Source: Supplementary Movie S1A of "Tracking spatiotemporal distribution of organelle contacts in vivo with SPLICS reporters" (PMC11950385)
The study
The authors use SPLICS, split-GFP reporters that fluoresce where two organelle membranes lie close together, to follow four kinds of organelle contact over time in zebrafish neurons, Drosophila wing neurons and mouse motor neuron-like cells.

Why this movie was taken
It belongs to the zebrafish time-lapse set, one movie per contact type. Judging by the figure order (the file's caption gives only its number), this one shows the short-range endoplasmic reticulum-mitochondria reporter. It is expressed transiently through GAL4/UAS in Rohon-Beard mechanosensory neurons of a living, anaesthetised embryo about 24 h after fertilisation, with no other treatment. Green is reconstituted GFP, marking contact sites; the construct also carries cytosolic DsRed, which is not evident in the frames supplied. Single panel, raw confocal images, 63x objective. Such recordings used one frame every 3-6 s for 2 min; the exact interval here is not given and no clock is printed. Scale bar 25 µm.

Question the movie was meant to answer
How do the contact sites in the axons behave over time; do they move, and if so, how?

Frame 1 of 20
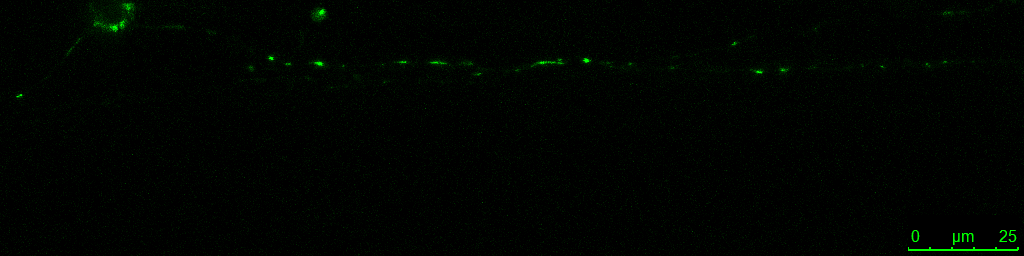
Rohon-Beard neurons sense touch in the embryo, sending long axons along the spinal cord and peripheral branches into the skin. In axons generally, the ER runs as a continuous thin network, while mitochondria are separate organelles that kinesin and dynein carry along microtubules or that stay docked. Where the two membranes lie within roughly 10 nm, they exchange calcium and lipids. SPLICS puts one GFP fragment on each membrane, so GFP forms only at such appositions. The movie asks whether these contacts stay put or travel, perhaps riding on moving mitochondria.

At the start, contacts are already established in both cell body and axon. In the soma, partly in view, they surround a dark centre that is probably the nucleus. Along the axon they are discrete and unevenly spaced: some are compact puncta 1-2 µm across, others stretch to about 7 µm, which would fit ER lying along an elongated mitochondrion or several contacts too close to resolve. Fainter spots on neighbouring processes suggest other branches or axons. Dark stretches lack detectable contacts, not necessarily mitochondria or ER. One frame cannot separate docked from moving contacts, and because reassembled GFP is very stable, the reporter may itself prolong them.

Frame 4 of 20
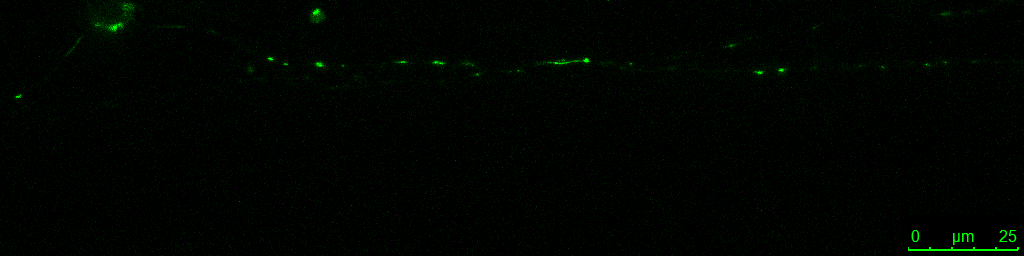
Most ER-mitochondria contacts are holding position, but one elongated contact has begun to travel along the axon. It creeps about 1 µm over the first two intervals, then its front advances roughly 3 µm in the last one and meets a bright punctum that has not moved. At 3-6 s per frame that step is about 0.6-1.1 µm/s, the range of motor-driven mitochondrial transport. The likeliest reading is that a mitochondrion is being pulled along a microtubule with its ER apposition still attached. The direction is away from the cell body in view, which would be anterograde, probably by kinesin, if this axon belongs to that neuron.

The brightest part of the contact shifts forward too, so it is not simply growing at its tip, though a faint tail behind suggests some stretching. A small punctum alongside stays put as it slides past, which rules out tissue drift. Touching the docked punctum does not show fusion; the two may only overlap.

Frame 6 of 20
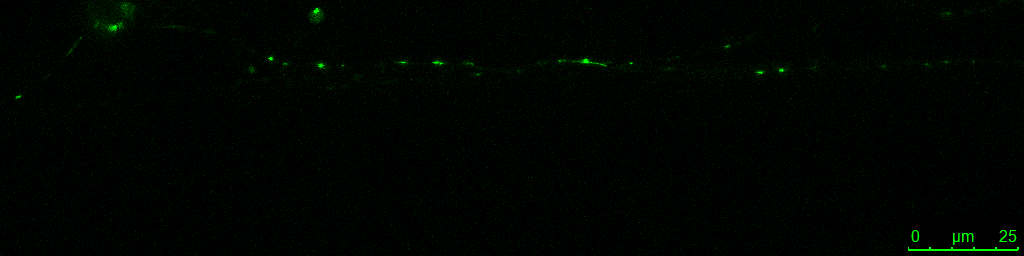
The moving ER-mitochondria contact slides past the docked one and keeps going. Its front emerges about 1 µm beyond the stationary punctum, then advances roughly another 3 µm, so motor-driven transport continues at about 0.5-1 µm/s, still away from the cell body in view. The docked contact does not move, and the traveller runs just beside it, so the earlier meeting was probably an overlap and not capture. The combined signal is higher while they coincide, as two overlapping contacts would give, but this alone cannot exclude fusion. Neighbouring organelles in one axon thus appear to be controlled individually: one engaged with motors, the other probably anchored to the cytoskeleton, although two closely apposed axons could look the same.

The bright trailing part also advances, which supports transport of an existing contact over growth at the tip. A thin, dimmer strand still reaches back to the small fixed punctum; it could be the organelle's stretched tail or separate contacts on ER that stayed behind.

A second contact is moving too, far more slowly. On the thin process that diverges further along, a punctum creeps about 1 µm in the opposite direction, toward where that process joins the bundle (roughly 0.1 µm/s). This would be retrograde if the process branches from this axon. Such slow creep suggests a tethered organelle being tugged more than sustained transport. Most other contacts hold position.

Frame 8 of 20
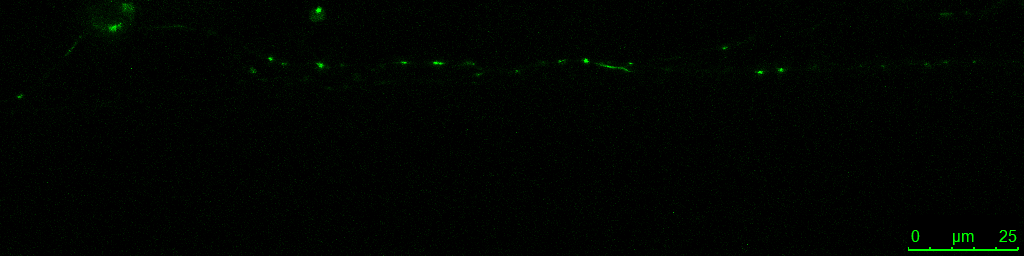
The moving ER-mitochondria contact now pulls clear of the docked one, showing that they are separate structures. Its front advances about 2 µm, then 3 µm (roughly 0.4-1.1 µm/s), still away from the cell body in view. Its rear follows, leaving a dark gap beyond the docked punctum, which keeps its place and has faded only about as much as several other docked contacts. The contact stays about 7-8 µm long, so transport of the whole structure, not growth, explains the advance. The dim strand noted earlier was therefore mostly its tail, while the small fixed puncta behind remain.

The GFP remains elongated throughout, so the apposition persists during transport. The axonal ER need not be dragged bodily: reporter complexes could slide through its fluid membrane with the mitochondrion, although a co-moving ER tubule is equally possible. The front bends and draws level with another small stationary punctum, but nearly 2 µm to one side, probably following a separate microtubule path or neighbouring axon.

The punctum on the diverging process creeps on by a little under 1 µm, about 2.5 µm in all since the start, still opposite to the traveller. Contacts in this bundle therefore move both ways, and at very different speeds. Other axonal contacts largely hold position.

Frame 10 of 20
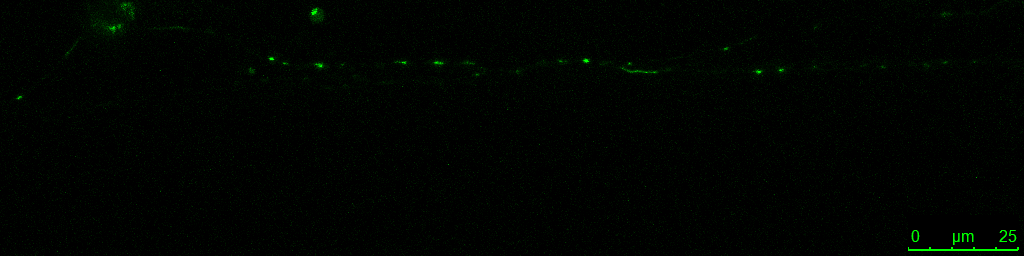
The mitochondrion thought to carry this ER contact is still being hauled along its axon, away from the visible cell body. Front and rear both advance about 3.5 µm, then about 2.5 µm (very roughly 0.4-1.2 µm/s), so the contact stays near 8 µm long: the apposition is neither shedding nor growing in transit. The slightly shorter second step hints at uneven motor pulling, but one interval cannot establish slowing.

The bend seen at its front stays in place beside the small stationary punctum while the contact threads through it, so the curve belongs to the path, set by the axon or its microtubules, not to the organelle. The faint process that diverges here leads to the punctum that had been creeping the other way; that punctum has now stopped, and the traveller keeps to the other route. This strengthens the idea that some neighbouring contacts lie in a separate branch or axon.

Ahead lies a dim contact that has barely moved; the front has nearly reached it. Most other contacts remain docked.

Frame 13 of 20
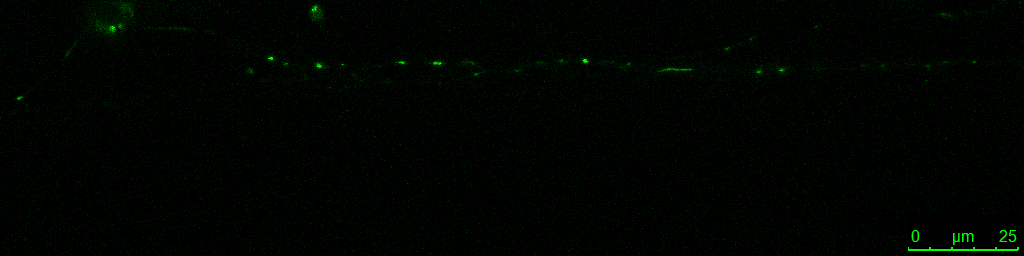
The mitochondrion presumed to carry this ER contact is now slowing along its axon, still heading away from the visible cell body. Its front advances about 4 µm, then 3 µm, then only a little over 1 µm, so its speed falls roughly threefold, to about 0.2-0.4 µm/s. Over three successive steps this supports the uneven pulling suspected earlier. The rear slows in parallel and the contact stays about 8 µm long, so the organelle decelerates as a unit rather than being stretched or compressed against an obstacle.

The traveller has run over the dim contact ahead and now overlaps its position. In Rohon-Beard axons of older larvae, stationary mitochondria act as roadblocks that make passing ones slow or pause more often (PMC6579510), so this contact could be the cause if it marks a mitochondrion in the same axon; capture there cannot be judged while the two overlap. Loss of engaged kinesins, opposing dynein or drag from the ER could also do it. Local calcium has been proposed to halt mitochondria through Miro in other neurons, but calcium is not measured here. The bright docked pair is still about 14 µm away and cannot be blocking it. Most other contacts hold position.

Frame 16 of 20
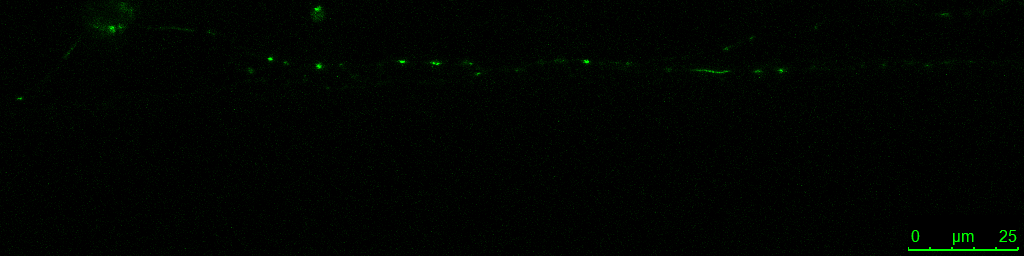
The mitochondrion thought to carry this ER contact has recovered its speed, so the earlier slowing was brief and not the start of docking. It never quite stopped: it advances a little over 1 µm in the first interval, then about 3.5 µm in each of the next two (roughly 0.6-1.2 µm/s), still away from the visible cell body. In Rohon-Beard axons mitochondria usually keep their direction after pausing (PMC6579510), and this one does too. Motors were probably briefly outpulled or partly detached and then re-engaged. A small local obstacle could do the same.

The slow phase fell while the traveller overlapped the dim contact, but a causal link is only a guess. That contact now reappears behind it, at the same place, so it was neither captured nor carried along.

The rear follows nearly in step, and the contact is at most slightly longer, 8-8.5 µm, so the apposition survives both braking and restart. Its front dips where the track probably curves, and the docked pair is now only about 5-6 µm ahead.

Far behind the traveller, one elongated docked contact briefly reaches about 2-3 µm toward the cell body as a faint extension, then largely draws back, so docked contacts are not wholly static. Most others stay put.

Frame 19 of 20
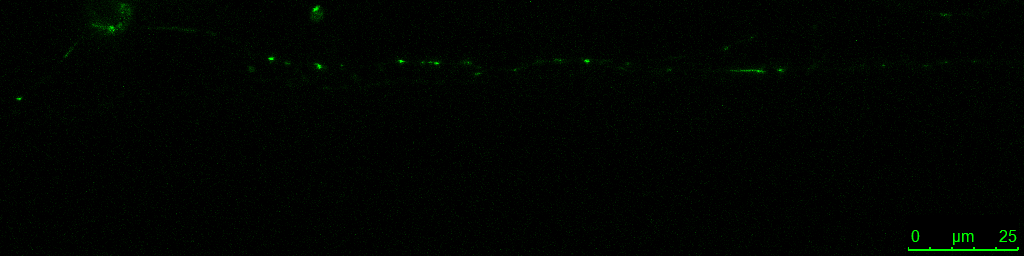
The mitochondrion presumed to carry this ER contact keeps travelling away from the visible cell body and now reaches the docked pair, running over its nearer member. Its front advances about 2.7, 2 and then 3.3 µm (roughly 0.3-1.1 µm/s), and the rear keeps pace, so the restart has held, with some unevenness. The contact remains about 8 µm long, showing that the apposition moves as a unit.

The dip noted earlier stays at one spot while the organelle threads through it, then lies behind it. This supports a curved microtubule track or axon over bending of the organelle.

The shorter step falls just before the nearer contact, but the traveller then runs over it without stalling. That contact held its place until it was covered. The brightest part of the front coincides with that position, so the two signals probably just add; fusion or new contact formation cannot be judged until they separate. The farther contact remains docked, with a gap of about 2-3 µm.

Meanwhile the docked contact that had briefly reached toward the cell body has given off two dim puncta on that side, about 1.5 and 3 µm from its bright remainder. Fission of its mitochondrion, with pieces carried back by dynein, is one possibility; a stretched organelle that keeps contact only in patches is another.

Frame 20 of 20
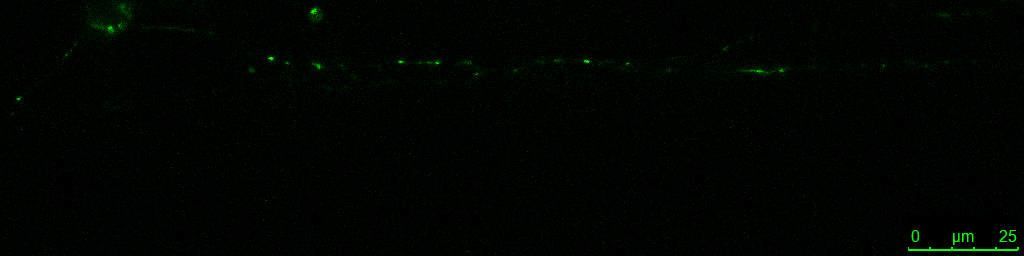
The mitochondrion thought to carry this ER contact is still moving away from the visible cell body, and its front now reaches the farther docked contact. Its rear and front both advance about 2.3 µm (roughly 0.4-0.8 µm/s), with a small dip in the strand closing the former gap. The contact is still about 8 µm long, but its front can hardly be separated from the docked signal.

The brightest spot stays over the nearer docked contact while the traveller slides through, and it is about as bright as the two would be together. This supports two adding signals and shows that the docked contact is not being dragged along. Whether the traveller will pass or fuse with the farther one remains open.

The two puncta given off nearer the cell body have crept on, to about 2 and 4 µm from the contact they left, at roughly 0.1 µm/s and opposite to the traveller. They have not rejoined it.

Over the movie, one contact travelled about 48 µm in one direction, averaging roughly 0.4-0.8 µm/s with a brief slowing, two others gave short, slow movements the opposite way, and most stayed docked. ER apposition therefore seems compatible with motor transport, although mitochondria were unlabelled and stable GFP may prolong the contact.

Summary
Rohon-Beard neurons hold ER-mitochondria contacts in the cell body and at discrete sites along their axons, where the membranes can exchange calcium and lipids. Over 19 intervals (about 57-114 s at 3-6 s per frame), most axonal contacts stayed docked, while one elongated contact, about 8 µm long, travelled away from the visible cell body. It crept at first, sped up by frame 4 (9-18 s) and cleared a docked contact by frame 8 (21-42 s). It slowed near frame 13 (36-72 s), resumed by frame 16 (45-90 s) and overlapped the docked pair by frame 20.

It covered about 48 µm, averaging 0.4-0.8 µm/s, and front and rear kept pace. This fits a mitochondrion hauled by microtubule motors; in Rohon-Beard axons the fast anterograde state averages 0.62 µm/s (PMC6579510) and most growing microtubules point their plus ends outward (PMC5397401). Kinesin is therefore likely if the axon belongs to that neuron. A faint process does lead from the cell body into this bundle, but other axons join it too.

Two docked contacts also shifted, slowly and the other way. A punctum on a diverging process crept about 2.5 µm by frame 8 and stopped; a contact nearer the cell body gave off two dim puncta after frame 16, which reached about 2 and 4 µm from it. Other neighbours kept their places, so this was selective and not tissue drift.

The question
Largely answered for this axon. The movie shows three behaviours: most contacts stay docked, one moves persistently in one direction without visible reversal, and two make short, slow movements of about 0.1 µm/s in the opposite direction. Frames 1, 6, 10, 16 and 20 show the long displacement; frames 6-8 show it passing a docked contact that stays behind; frames 10-16 show the slowing and recovery; frames 3-8 and 16-20 show the slow movers. The traveller's nearly constant length supports transport of an existing contact over growth at the tip.

One traveller cannot give the mobile fraction or usual direction. Unlabelled mitochondria and microtubules leave the mechanism inferred. The unstated interval leaves speed uncertain twofold, although 20 frames in a full 2 min recording would mean about 6 s per frame, favouring about 0.4 µm/s. Reassembled GFP separates poorly and takes time to form, so it could prolong contacts and miss brief ones (PMC5988678).

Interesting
1. Apposition extends over about 8 µm and survives transport. That is long compared with the short axonal mitochondria of cortical neurons (PMC6258764). An ER tubule may travel along, or reporter complexes may slide through stationary ER. Persistence of the signal is clear; the mechanism is open. Image ER and mitochondrial markers together, photobleach part of the traveller, and repeat with a reversible contact reporter.

2. The traveller passes docked contacts without displacing them, suggesting that each organelle has its own motor or anchor state. Confidence is moderate, because closely apposed axons could look alike. Label single axons and microtubules at higher resolution, then perturb the anchor syntaphilin.

3. The traveller slows about threefold while overlapping a dim fixed contact, then restarts and leaves it behind. Stationary mitochondria act as roadblocks in these neurons (PMC6579510), which fits; local calcium acting through Miro is another possibility. Confidence in the slowing is fairly high, but in a causal link low (one event), and the docked contacts passed earlier and later did not clearly stall it. Map many pauses against fixed contacts with simultaneous calcium imaging, and test calcium-insensitive Miro.

4. A docked contact gives off two puncta toward the cell body. Mitochondrial fission at an ER contact, followed by slow retrograde transport, would explain this, but so would stretching with patchy contact. Confidence is fairly high that they separate, low for the cause. Label the mitochondrial matrix and Drp1 together with the contacts.

